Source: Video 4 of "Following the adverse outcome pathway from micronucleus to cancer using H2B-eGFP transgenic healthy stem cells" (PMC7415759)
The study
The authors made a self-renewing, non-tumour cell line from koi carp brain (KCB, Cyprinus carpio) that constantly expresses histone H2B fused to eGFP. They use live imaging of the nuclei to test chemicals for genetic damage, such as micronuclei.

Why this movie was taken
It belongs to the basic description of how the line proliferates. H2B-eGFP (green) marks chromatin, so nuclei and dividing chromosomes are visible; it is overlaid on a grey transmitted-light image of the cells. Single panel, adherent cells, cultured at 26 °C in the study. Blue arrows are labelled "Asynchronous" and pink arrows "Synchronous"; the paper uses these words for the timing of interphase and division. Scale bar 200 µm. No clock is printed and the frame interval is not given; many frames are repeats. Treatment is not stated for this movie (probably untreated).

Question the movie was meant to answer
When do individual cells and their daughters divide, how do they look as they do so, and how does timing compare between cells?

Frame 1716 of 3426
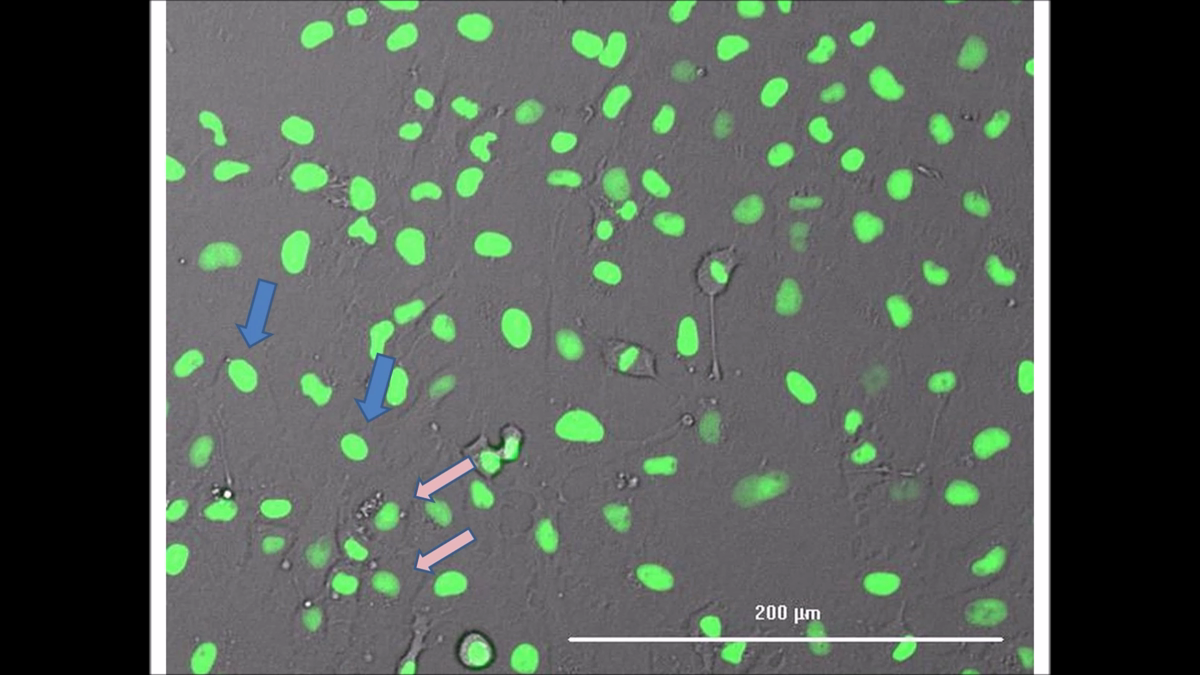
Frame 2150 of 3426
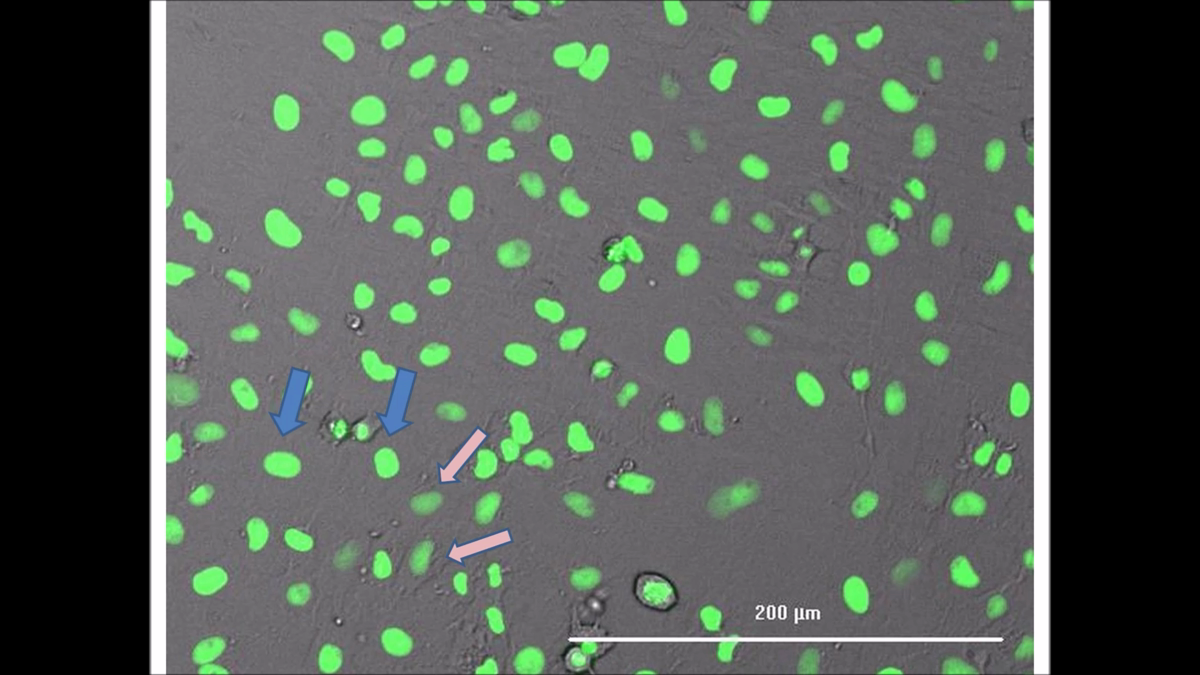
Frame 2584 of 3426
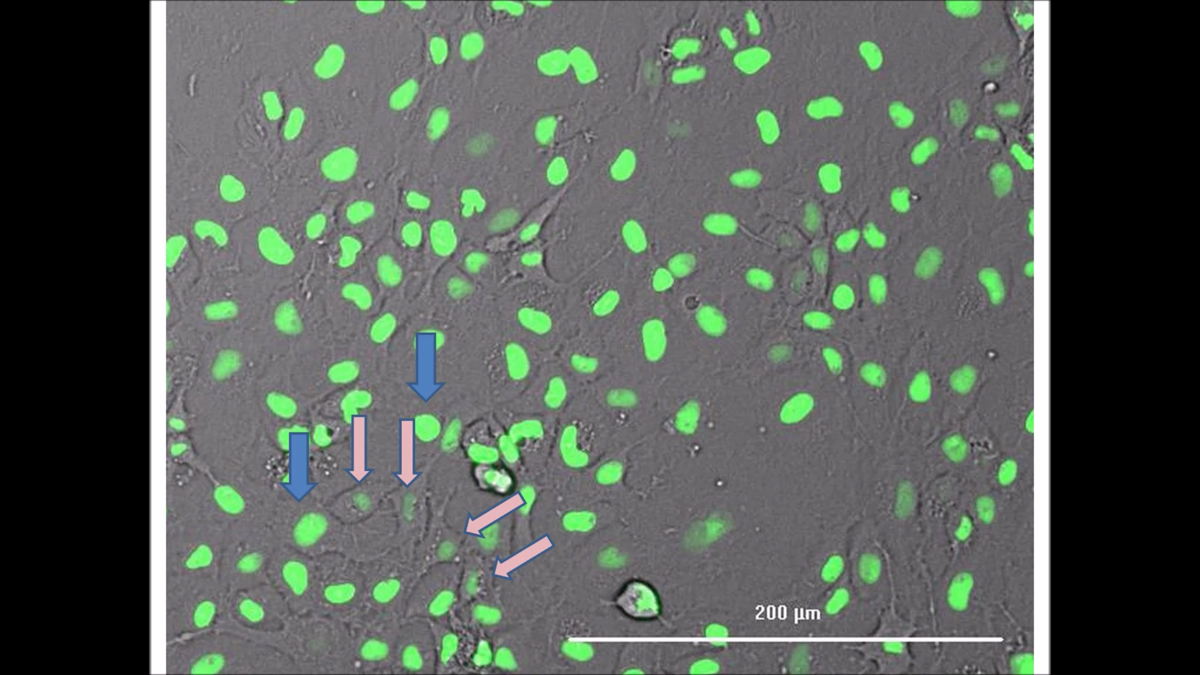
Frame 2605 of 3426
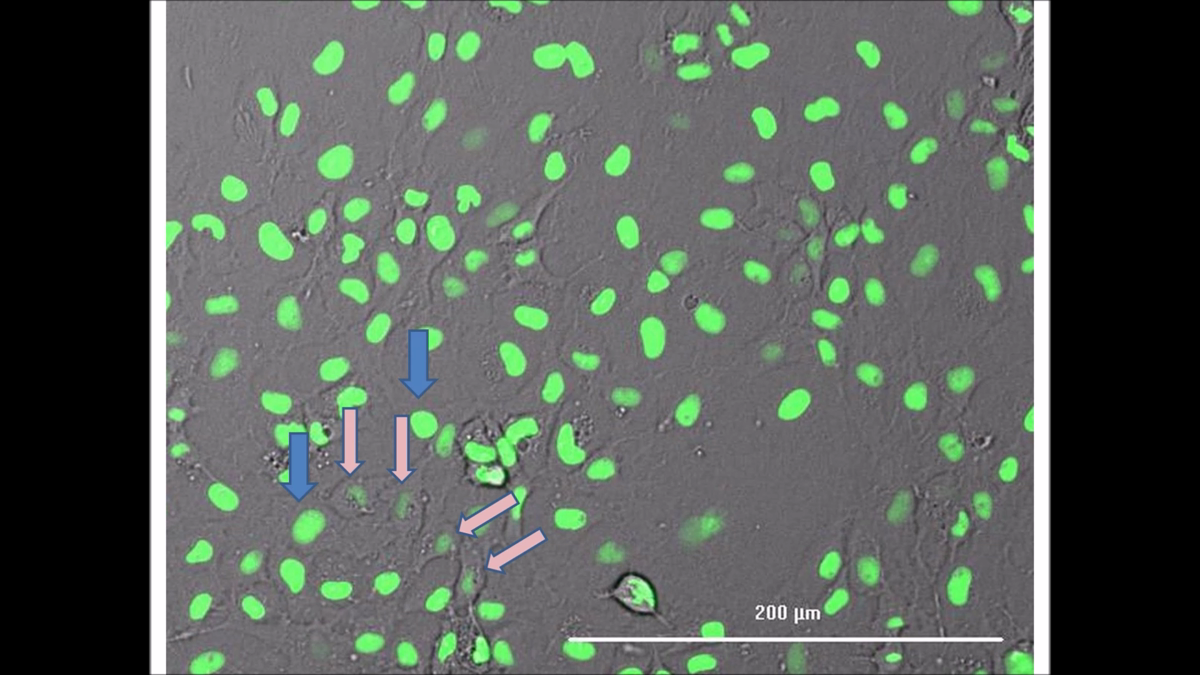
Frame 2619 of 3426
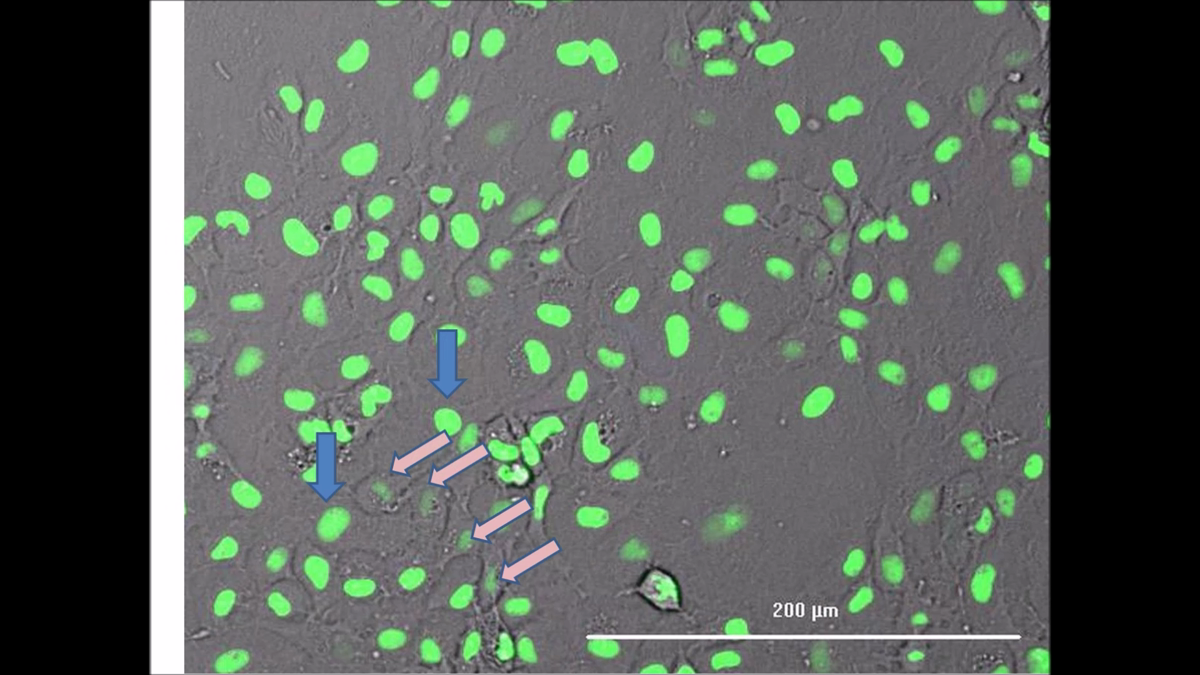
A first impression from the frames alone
A mitosis lasting about 100 images ends in two bodies, one with chromatin in pieces. The cell holds condensed, ragged chromatin in a rounded body from about 1813 and divides by about 2635, against about 3-11 images in marked cells. One daughter then keeps dim, patchy chromatin arranged as a rough ring. Very long mitoses are known to end often in death or in exit without division, so late cytokinesis with an abnormal daughter is an informative third outcome. A spindle checkpoint delay is a guess, since the spindle is not labelled.

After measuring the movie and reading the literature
Very long cell division, then daughters may merge
One carp brain cell of 31 timed took about 104 images to divide where 27 ordinary cells took 4-9, and both of its daughters had misshapen, patchy chromatin and later came together, perhaps merging into one cell.

The boldest claim kept is a count: 1 of 31 timed divisions lasted 104 images, against 4-9 in 27 others and 16, 19 and 31 in three slower ones. Untested, because nothing but H2B is labelled, are why the cell was delayed, whether it exited by anaphase or by slippage, and whether its daughters truly fused.

The cell is one cell throughout. Tracked backward it is a smooth interphase nucleus, visible by eye to about frame 289. At 1807 its chromatin becomes grainy, at 1813 it is condensed, and the cell rounds. It stays condensed until a furrow cuts it at 2635. One tracker jump coincides with a shift of the whole image, and the frames around it show the same cell. I counted unique images because the film repeats frames. Scaling to the paper's synchronous interphases gives roughly 5.5-9 h, an inferred clock; the paper states cytokinesis durations of 0.3-3.3 h.

During the delay the chromatin is first compact, then loosens and moves to one side. No plate is seen. The two products receive similar chromatin areas and both respread, which argues against death. The first reader noted one abnormal daughter; both are abnormal. The lower carries separate pieces from 2665 and a ring by about 3145-3217; the upper becomes a dim band with dots.

About 86 images after division the line between the sisters breaks up and their crescents face one granular centre. At low threshold they then form one object in both later frames sampled. The same threshold had joined them once before, at 2983, without lasting effect, so this measure is not proof. I favour regression of an unfinished cytokinesis at about 0.6, with overlap as the main rival, and only 14 images remain to judge it.

This is not a rule for slow mitoses: the daughters of the 16- and 19-image cells looked smooth as far as followed. The event was not seen in 3 other movies, but the search there was weak.

The paper's text read and Figs 1, 2 and 4 do not show this cell; Fig. 3, micronucleus frequencies by its caption, was not opened. The nearest paper opened reports human sisters fusing after 7 h in cytokinesis with chrysotile, and ring nuclei are a known marker of instability. What is left is a single fish-cell example combining these.

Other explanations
1. Tracking error joining two cells: checks speak against it (about 0.02).
2. Dying cell or apoptotic fragments: against it, normal entry, rough chromosomes, respreading of both bodies, presence to the end. Fading, patchy chromatin is a point for it; late decline is not excluded (about 0.05).
3. Mitotic slippage with a furrow, rather than true anaphase: no plate or clear anaphase plates were seen, chromatin was scattered and one-sided; not excluded (about 0.4, within the best explanation).
4. Multipolar spindle or cohesion loss: chromatin loosens late; cannot be tested.
5. Light or culture stress: 27 ordinary divisions between frames 541 and 2929 stayed at 4-9 images, so not general; a single sensitive cell is not excluded. Treatment is not stated for this movie.
6. Overlap of two sisters, not merging: supported by the transient joining at 2983; against it, boundary loss and shared centre (about 0.4).
7. Frame repeats: excluded by counting unique images in all cells.
8. Dim, patchy look from focus or display: neighbours in the same frames are bright and smooth, but some nuclei in the field are dim, so dimness alone is not evidence; shape is.

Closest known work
Nearest, opened: PMC4891019. Chrysotile-treated RPE-1: 'After 7 h in cytokinesis, the cells approached and fused, generating one binucleated cell'; multipolar mitoses were often followed by fusion. Same: late rejoining of sisters. Differs: fibre-treated human cells; no very long preceding mitosis in the passages read.
Opened: PMC10822581. Toroidal nuclei as a marker of chromosomal instability. Same: ring form around cytosolic contents. Differs: here an open C, apparently from two sister nuclei.
Abstract only: PMC3006339 (slippage versus death in drug arrest); PMC4946878 (p53 arrest after prolonged mitosis); PMC6721694 (heat stress, slippage, cytokinesis failure and fusion); PMC7502055 (micronucleus fates in HeLa-H2B-GFP).
Left as new: only the combination, in one fish cell, of a 104-image mitosis, two abnormal sisters and their possible rejoining around one centre.

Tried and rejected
Tracking error, dead mass and neighbour. Frame-repeat inflation. Split detection as a census: 169 candidates, many just touching nuclei, and it missed the target, so 36 were viewed and 27 ordinary kept. Object joining as proof of merger: dropped because it also occurred at 2983. Giant nucleus as cause: 85th percentile of area, large but not extreme. Slow mitosis always giving abnormal daughters: not so for the 16- and 19-image cells.

